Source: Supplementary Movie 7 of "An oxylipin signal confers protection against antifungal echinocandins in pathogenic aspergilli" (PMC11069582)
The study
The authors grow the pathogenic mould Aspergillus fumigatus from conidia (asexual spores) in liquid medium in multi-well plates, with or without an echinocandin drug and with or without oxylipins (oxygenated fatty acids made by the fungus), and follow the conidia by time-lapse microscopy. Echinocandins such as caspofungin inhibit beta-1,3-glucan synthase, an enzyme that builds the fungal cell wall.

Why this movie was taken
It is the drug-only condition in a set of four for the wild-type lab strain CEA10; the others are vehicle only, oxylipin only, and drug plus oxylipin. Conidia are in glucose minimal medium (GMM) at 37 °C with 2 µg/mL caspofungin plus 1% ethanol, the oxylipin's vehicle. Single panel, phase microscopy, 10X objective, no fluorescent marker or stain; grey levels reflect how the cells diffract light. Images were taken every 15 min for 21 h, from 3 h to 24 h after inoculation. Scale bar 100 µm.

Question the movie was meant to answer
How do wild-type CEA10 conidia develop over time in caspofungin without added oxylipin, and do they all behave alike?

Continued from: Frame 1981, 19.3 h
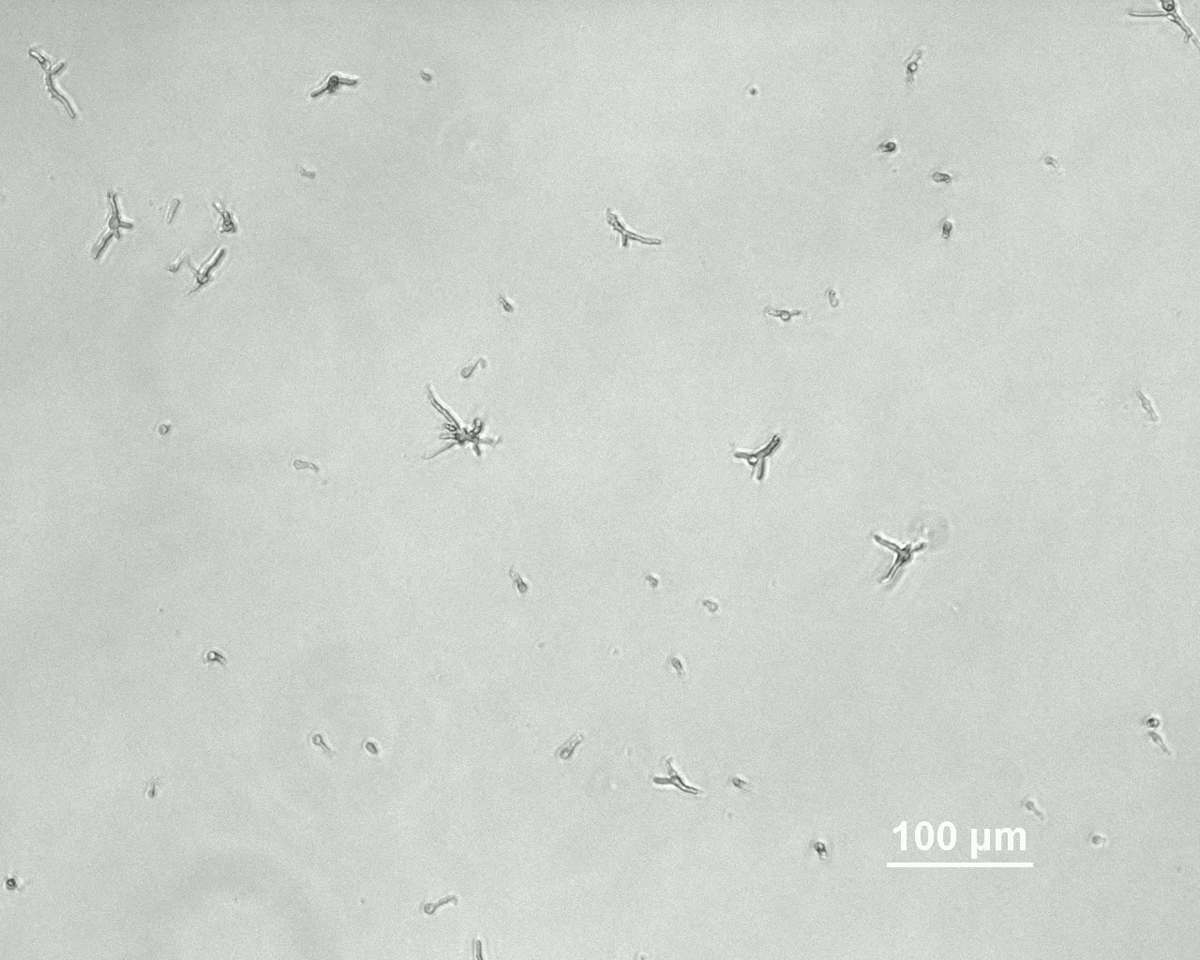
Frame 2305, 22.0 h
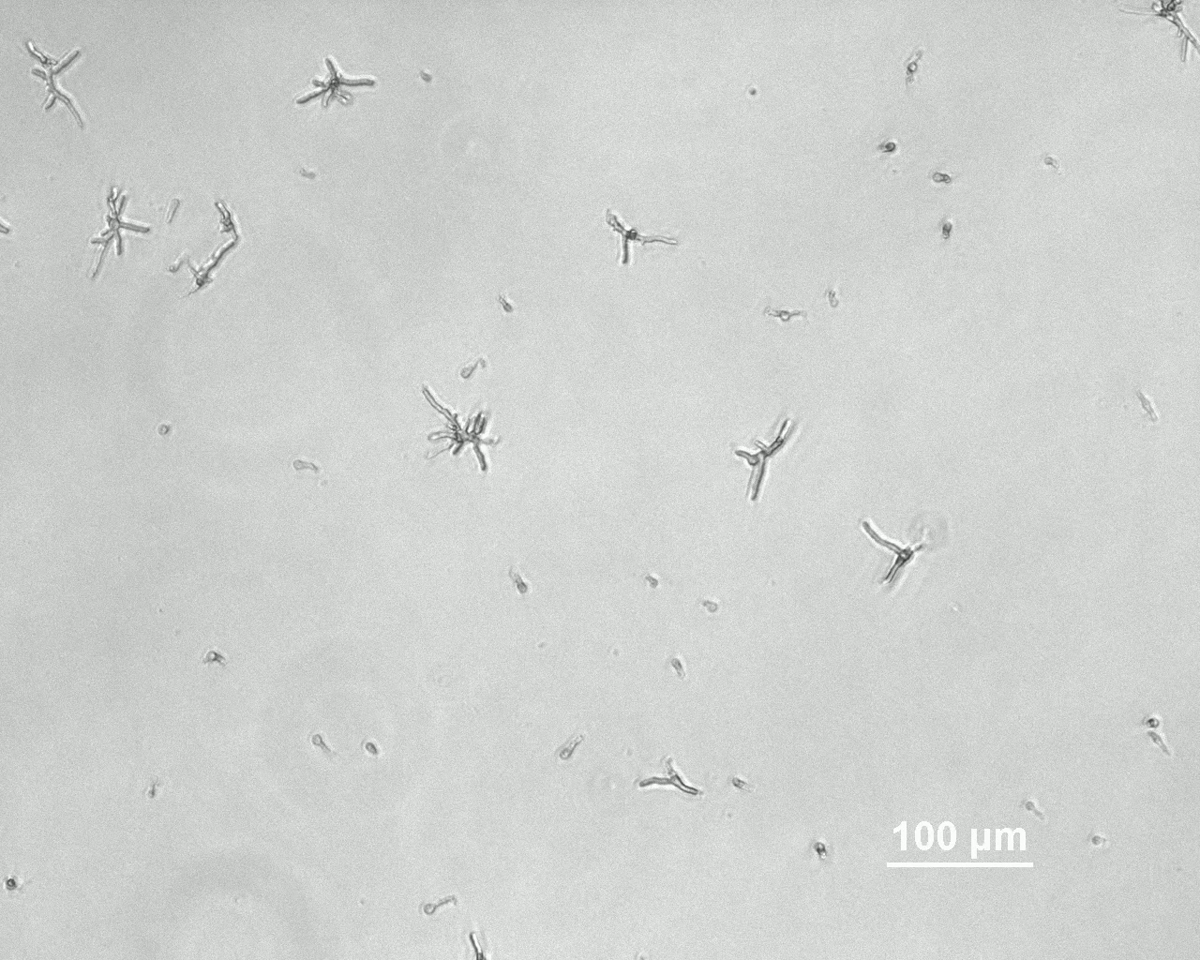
The split in the population is hardening: about ten germlings keep building new arms, while most stalled or emptied ones barely change and the tiny spore near the top stays inert. No new germination is evident, so the gap now comes mainly from branching by established survivors, which probably have several sealed compartments to fall back on.

Tip loss and regrowth still go together within single colonies. In the leader, the upper arm is dark to its tip again by about 20 h. The germling at the left of the upper-left cluster adds several arms, then its long lower arm pales between 21.6 and 22.0 h while the others stay dark. The upper-central survivor loses contrast along one arm late in the interval as another lengthens. The compact cell near the top becomes a star of dark arms with paler short ones beneath.

Extension remains slow: an arm right of centre gains roughly 15 µm in 2.7 h. In the upper-left cluster, tubes from two neighbours grow until their tips meet by 22.0 h, but fusion cannot be distinguished from contact or overlap.

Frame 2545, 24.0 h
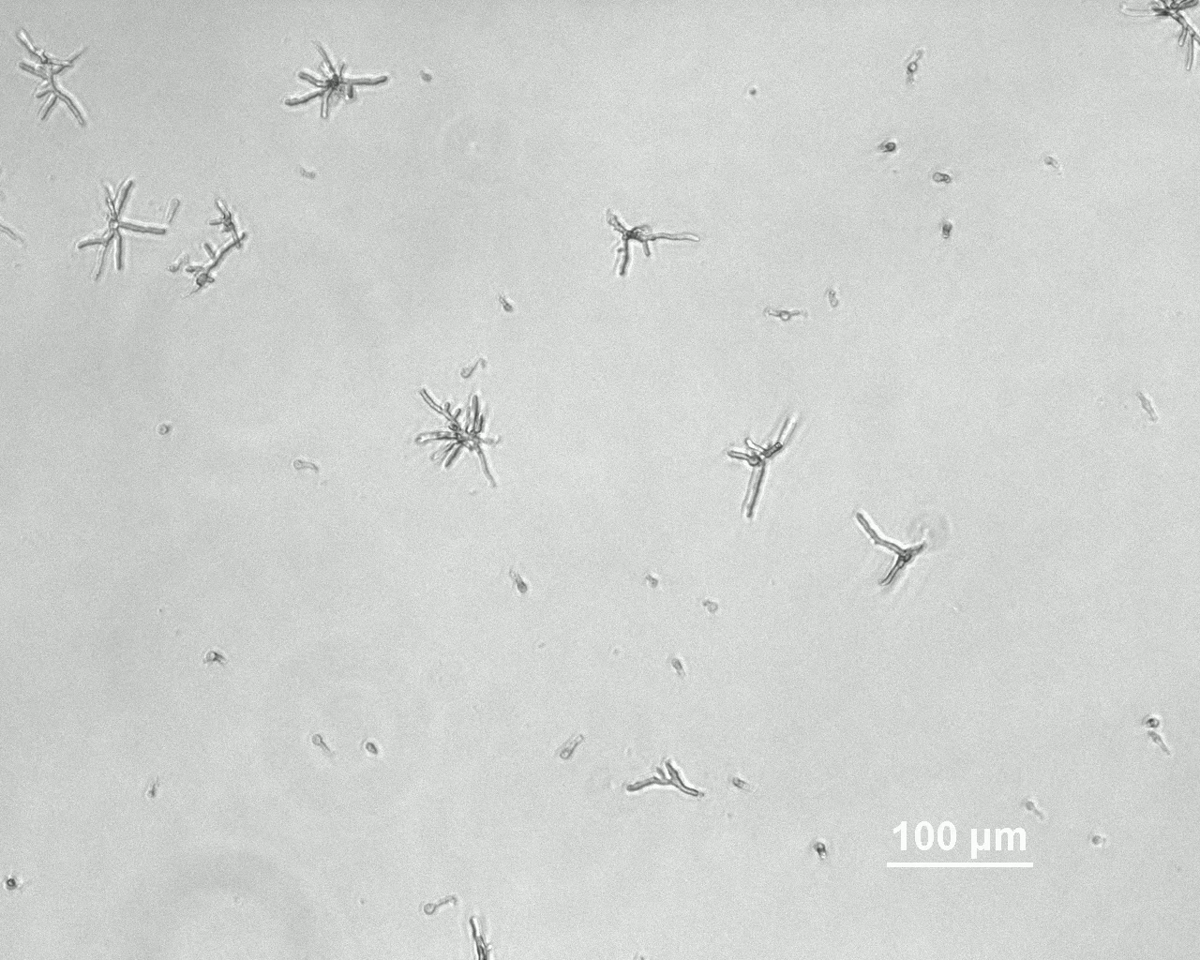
The survivors are keeping pace with their losses: as some arms empty, intact compartments keep setting up new growth sites. The leader's lower-right arm lengthens, then pales late in the interval, while its left-hand arms extend and short side branches stud its older upper arm. In the upper-left cluster, the left germling lengthens its sideways arm by about 11 µm, while a neighbour sprouts stubby laterals along its long tube. The two tubes that met there now extend past each other and cross, so they most likely overlapped rather than fused tip to tip. Polarity is being established along older tubes as well as at spore bodies, probably in septated, still-turgid compartments. A hypha entering at the left edge extends but ends pale, so late tips remain vulnerable.

The stalled or emptied germlings show no clear recovery, and the tiny spore stays inert. By 24 h, genetically matched conidia have diverged into non-germinated, arrested or lysed, and slowly branching fates. The vehicle field is by now a dense mat of hyphae, so caspofungin cripples growth here, but it does not clear the population; whether survivors differ by wall repair, dormancy or chance cannot be told.

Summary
*Aspergillus* conidia swell evenly, then build a tube from a tip whose new wall must resist turgor. Caspofungin blocks the synthase that makes that wall's main glucan. From 3 to about 8.4 h, roughly forty-five conidia (four settling in early) swelled unevenly in time, and none visibly burst. Germ tubes emerged from about 9 h, and trouble followed: cells paled abruptly, mostly between 11 and 14 h and in a staggered series, probably as cytoplasm leaked from ruptured walls. Some losses were partial, with a sharp line between an emptied tube end and a dark remainder. From about 14 h, some germlings regrew from intact bodies after losing a tube, suggesting that septa or plugs confined the damage, although several of these later emptied. By 19.3 h survivors branched densely as older arms failed, and by 24 h about ten were small colonies with arms of tens of micrometres. Most other cells were stalled or empty. Colony growth thus became a balance between compartment loss and new polarity sites, with no overall clearance of the population.

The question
They clearly do not behave alike. The 8.4 h frame shows near-universal but uneven swelling; 13.8 h shows dark germlings, pale ghosts and still-round spores side by side; 19.3 and 24.0 h show about a quarter of cells becoming stunted, branching colonies while most of the rest empty, and a few arrest or never germinate. The companion vehicle movie helps to assign causes. Its spores swell by a similar amount and about as many carry tubes by 11 h, although its leaders start earlier, at 7.5–8.5 h. Second tubes are common there, so neither swelling nor bipolar growth is a drug effect. Abrupt paling is different: nearly half of the drug-treated cells showed it by 13.3 h and no followed vehicle cell did. Vehicle spores then fill the field with hyphae by 24 h. Lysis is still inferred from lost contrast, viability of arrested cells is unknown, and one field per condition cannot give reliable proportions.

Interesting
Germination time does not simply set fate. Two of the earliest to polarise emptied by 11.2 h, yet another early one became the largest colony. The round spore near the top, tubeless at 13.8 h, became a branching star, while the late lower-left spore emptied from 16.7 h. Survival may depend on wall state or chance. The cases are clear but few; tracking many spores with a chitin dye would test this.

Arrest is not one state. Of three short germlings in the upper right that look unchanged from 13.8 to 24 h, two had already lost contrast abruptly, at about 12.0 and 13.2 h, and are probably dead; the third stopped growing near 11 h and faded only slowly. An egg-shaped germling lower down sat unchanged for about five hours before paling at 17.7 h. Drug washout with a membrane-integrity dye would separate living arrest from death.

Regrowth follows tube loss repeatedly, sometimes apparently inside the emptied tube, so compartmentalisation may underlie survival. I am confident of the regrowth, moderately of the sealing. In other work, mutants without septa lose viability in echinocandins [PMC8376064], and unseptated germlings do not regrow after lysis in caspofungin [PMC12884456]; labelling septa and Woronin bodies, and filming mutants lacking them, would test whether the same holds here.

